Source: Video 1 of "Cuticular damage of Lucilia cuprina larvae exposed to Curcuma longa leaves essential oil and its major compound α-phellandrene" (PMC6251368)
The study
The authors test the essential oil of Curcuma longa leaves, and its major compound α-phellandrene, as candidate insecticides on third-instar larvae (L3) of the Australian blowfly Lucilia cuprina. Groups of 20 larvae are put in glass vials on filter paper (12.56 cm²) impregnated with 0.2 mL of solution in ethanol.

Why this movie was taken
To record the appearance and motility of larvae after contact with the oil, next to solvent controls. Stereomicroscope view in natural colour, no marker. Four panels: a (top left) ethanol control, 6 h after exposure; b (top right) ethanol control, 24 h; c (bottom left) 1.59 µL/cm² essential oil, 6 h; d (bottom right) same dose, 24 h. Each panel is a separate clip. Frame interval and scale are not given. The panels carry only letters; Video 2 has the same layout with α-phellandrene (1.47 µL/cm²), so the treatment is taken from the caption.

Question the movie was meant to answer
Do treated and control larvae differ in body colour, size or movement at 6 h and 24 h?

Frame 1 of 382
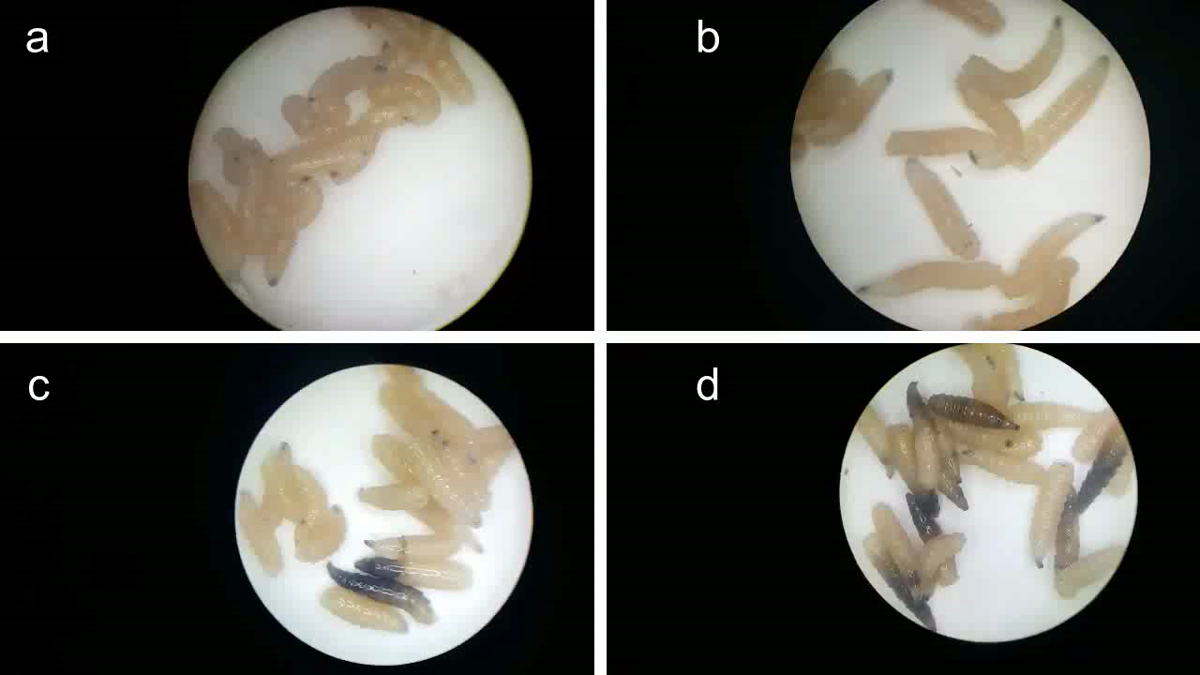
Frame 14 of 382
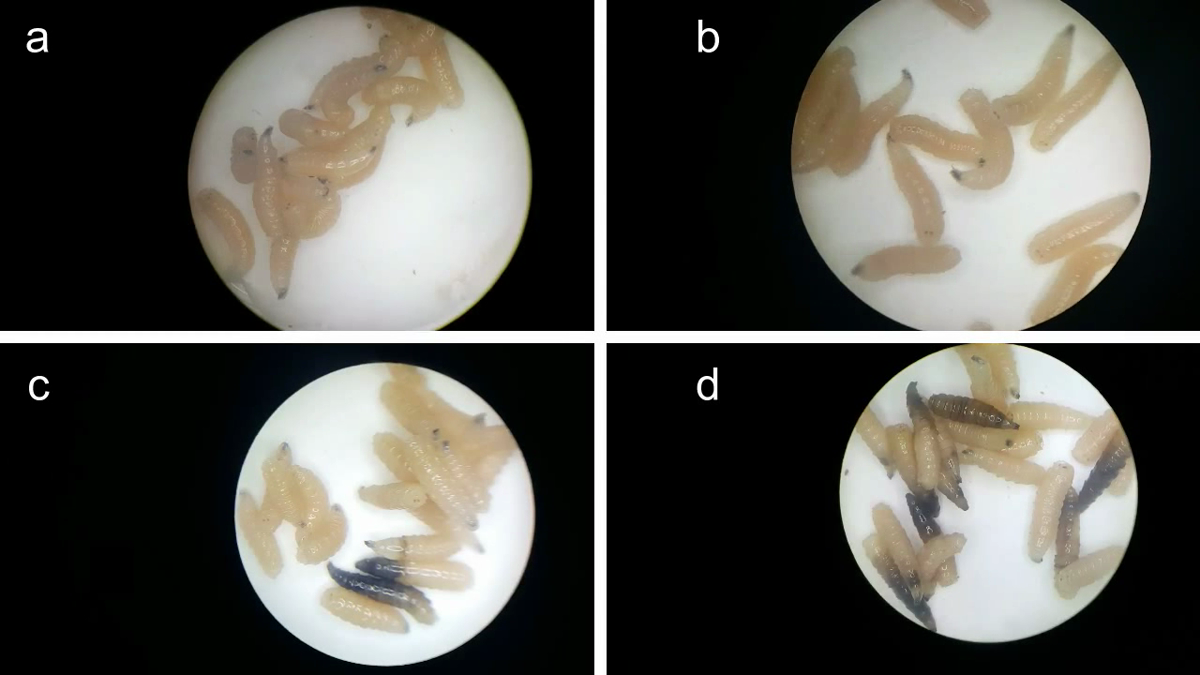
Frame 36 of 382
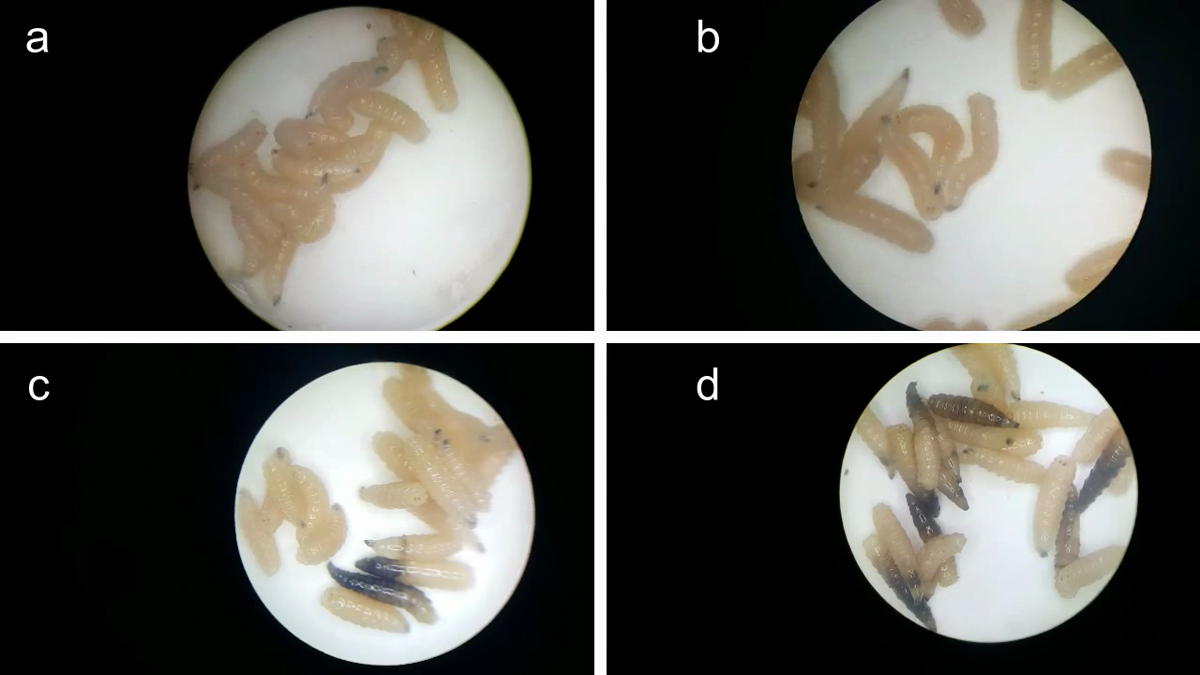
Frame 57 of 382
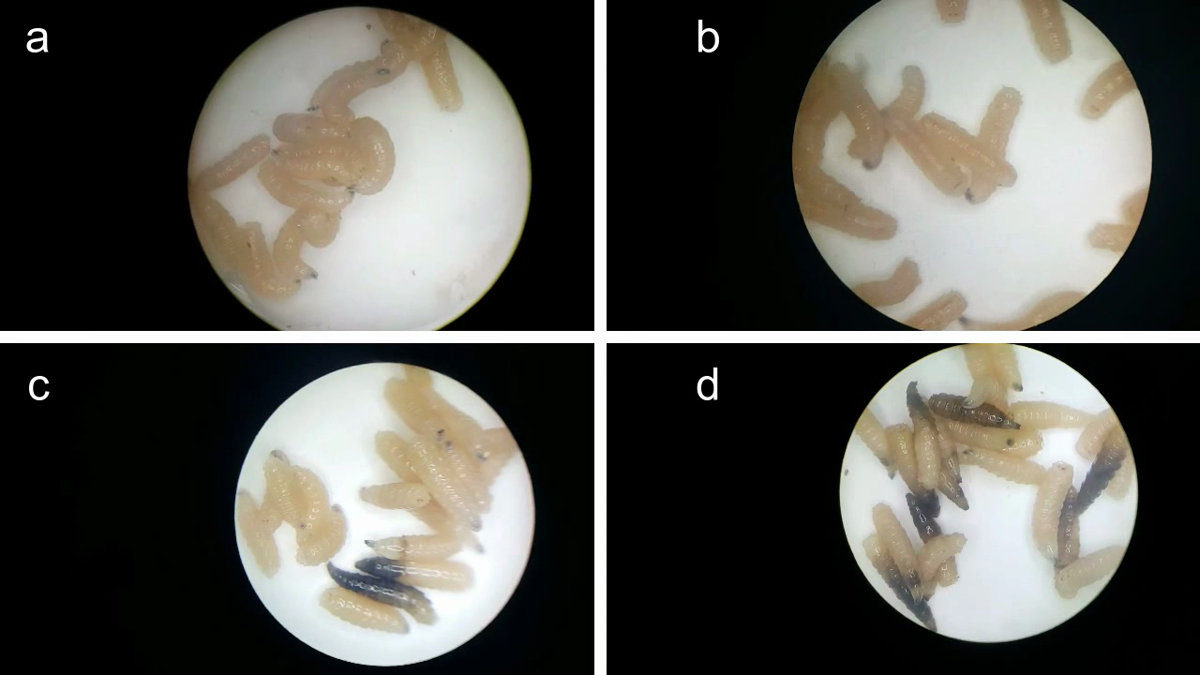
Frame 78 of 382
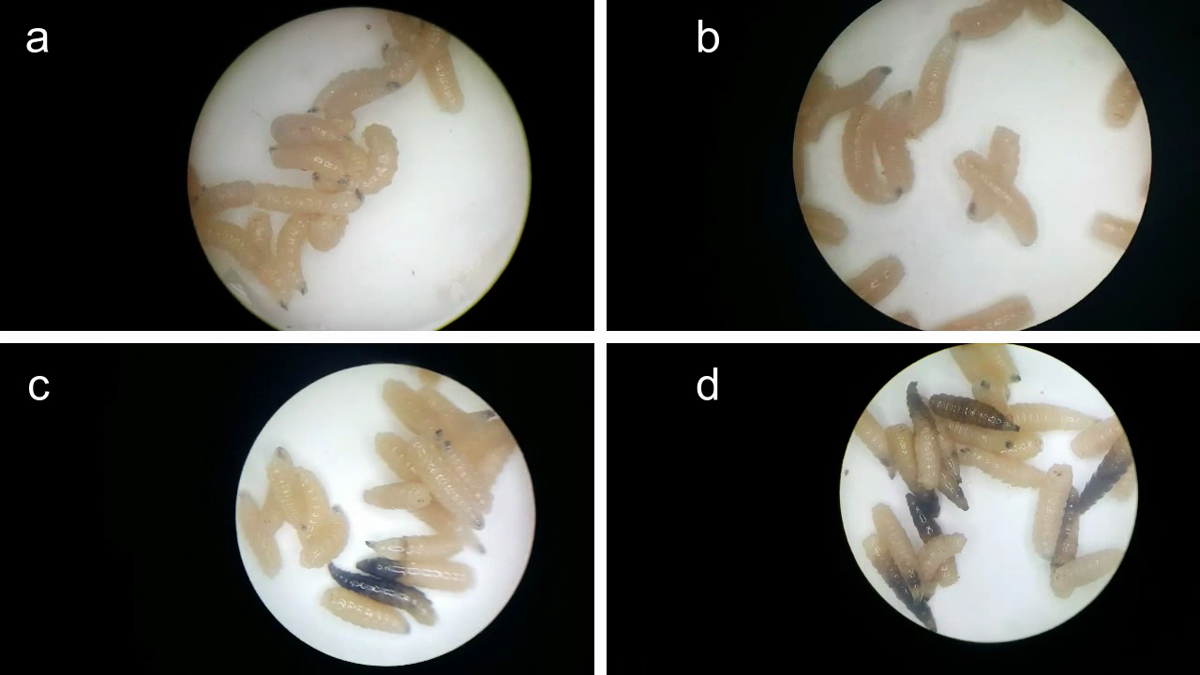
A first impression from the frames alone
Darkening is graded along the body and can stop at a sharp border near the head end. Seen: at 6 h one larva is black over roughly its front third with a sharp edge, and another has a single dark band near the head. At 24 h several are darkest toward the tapered end. The borders do not visibly move. Established: insect phenoloxidase makes melanin after tissue damage, and open circulation would tend to spread a soluble trigger. Inference: a border in one continuous body cavity suggests a local source such as damaged front epidermis, gut or salivary tissue, or blocked fluid mixing. Swallowed oil or thin front cuticle could localise it. Post-mortem change is an alternative.

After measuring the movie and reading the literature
Oil-exposed maggots blacken at the head end first
In two treated dishes filmed six hours after contact with turmeric-leaf oil or its main compound, all six maggots with black areas were black at the head end and paler behind, five of them with an edge about one body segment wide, while most neighbours were still pale.

Whether the black moves, what it is, and which tissue holds it cannot be tested in these clips: no larva was followed from 0 to 24 h, none was sectioned, and no killed untreated larvae were filmed. What can be tested is the pattern.

Six hours after contact with turmeric-leaf oil or alpha-phellandrene, six larvae have black areas, and all six are black at the head end and paler behind (two in Video 1, four in Video 2). Five have an edge about one segment wide, at 0.17 to 0.43 of measured length; the sixth fades gradually. The edges are wider than optical blur and stay put during the clip. A seventh larva has a pale front and only a brown ring at about 40% of its visible length, which does not fit a simple head-first story. It also lines up with its neighbour's border, so a contact mark is possible.

Control bodies have essentially no neutral-dark area. Treated bodies have 6% and 4% at 6 h and 10% and 13% at 24 h. An earlier version of this measurement was wrong and was replaced. The control clips seem to be shared between the movies, so there is one control pair. At 24 h the pattern is less tidy: at least two larvae do not fit, one brown almost throughout and one with alternating pale and dark segments.

The best account is wound-type melanin beginning near the head of dying or dead larvae and later involving more of the body; the chemistry and the spread are inferred. A local start is supported. The first reader's need for blocked mixing is not: bruised Drosophila larvae blacken from initiation sites for about two hours and can be black over only the anterior or posterior half. The main rival is that a clear front compartment reveals dark fluid which opaque fat body hides farther back. Post-mortem change also remains open.

The source paper already points to the colour change at the anterior end in its Video 2c caption, and reports progressive darkening. It lists no figures or document supplements. It does not mention the edge or ring. Papers from the same group report darkening without naming a region or colour change; the histology companion was not available. What is left as new is a count and a measured edge, in two dishes, of a known kind of half-body blackening. The deciding test is one treated larva filmed from 0 to 24 h beside a cold-killed untreated one, then sectioned across the edge.

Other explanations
1. Visibility (15%): dark fluid or tissue shows in a clear front compartment and is hidden by opaque fat body behind. For: the ring larva is paler and more translucent ahead of its ring. Against: black bodies at 24 h; variable borders. Needs dissection; not possible here.
2. Local barrier or front-only tissue damage (10%): for, one-segment edges in 5 of 6; against, positions vary and 1 of 6 is graded. Needs sections; not possible here.
3. Post-mortem oxidation independent of the oil (10%): for, dark larvae are still; against, many near-still larvae are pale. Needs killed untreated larvae; none filmed.
4. Contact staining, a fibre or a neighbour (5%, mainly the ring): for, the ring sits at the same image x as the adjacent larva's border and seems to run into it; against, borders recur in Video 2c without such alignment.
Drift, shadow or compression: rejected by stable borders and later unblocked frames.

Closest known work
Nearest: PMC8278228 (opened, passages). Blunt-injured Drosophila third-instar larvae blacken from initiation sites for about 2 h; black may cover small areas, the anterior half, the posterior half or the whole larva; all melanized larvae died as larvae. Same: half-body blackening in a fly larva. Differs: mechanical injury with variable site. Left as new: head end in 6 of 6 black larvae after chemical contact, with measured edge width and position.
PMC6657013 (opened): same oil and compound on Cochliomyia macellaria; progressive darkening, no region named.
PMC6612029 (opened): Tagetes oil on L. cuprina; colour change, no region named.
PMC4595066 (opened, passages): needle wounds melanize at the wound in Drosophila.
PMC4349733 (opened, passages): oil damage scored by segment in mosquito larvae; no darkening in those passages.
PMC7284550 (opened, passages): henbane on L. sericata; contraction and weak cuticle, no darkening in those passages.

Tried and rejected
Border width against edge blur and border position over 12 frames. Movement by small-region registration: no movement of dark parts, while a free pale larva moved about 15 px, so the test detects motion; 2-4 px shifts in Video 1c lie along a uniform patch's weak axis or reflect a push. Against me: the ring patch lost correlation (0.50) without moving, so the ring larva may be alive or pushed. Automatic border detection failed on the graded, ring and pale bodies, which were judged by eye from profiles. First dark-area measurement was invalid because its mask took in the black surround (controls read 0.64); the corrected field mask gives near zero in controls. Dark area mixes in brown-excluding thresholds and overlaps, so it is not a larva count. The two movies' controls are not treated as replicates.

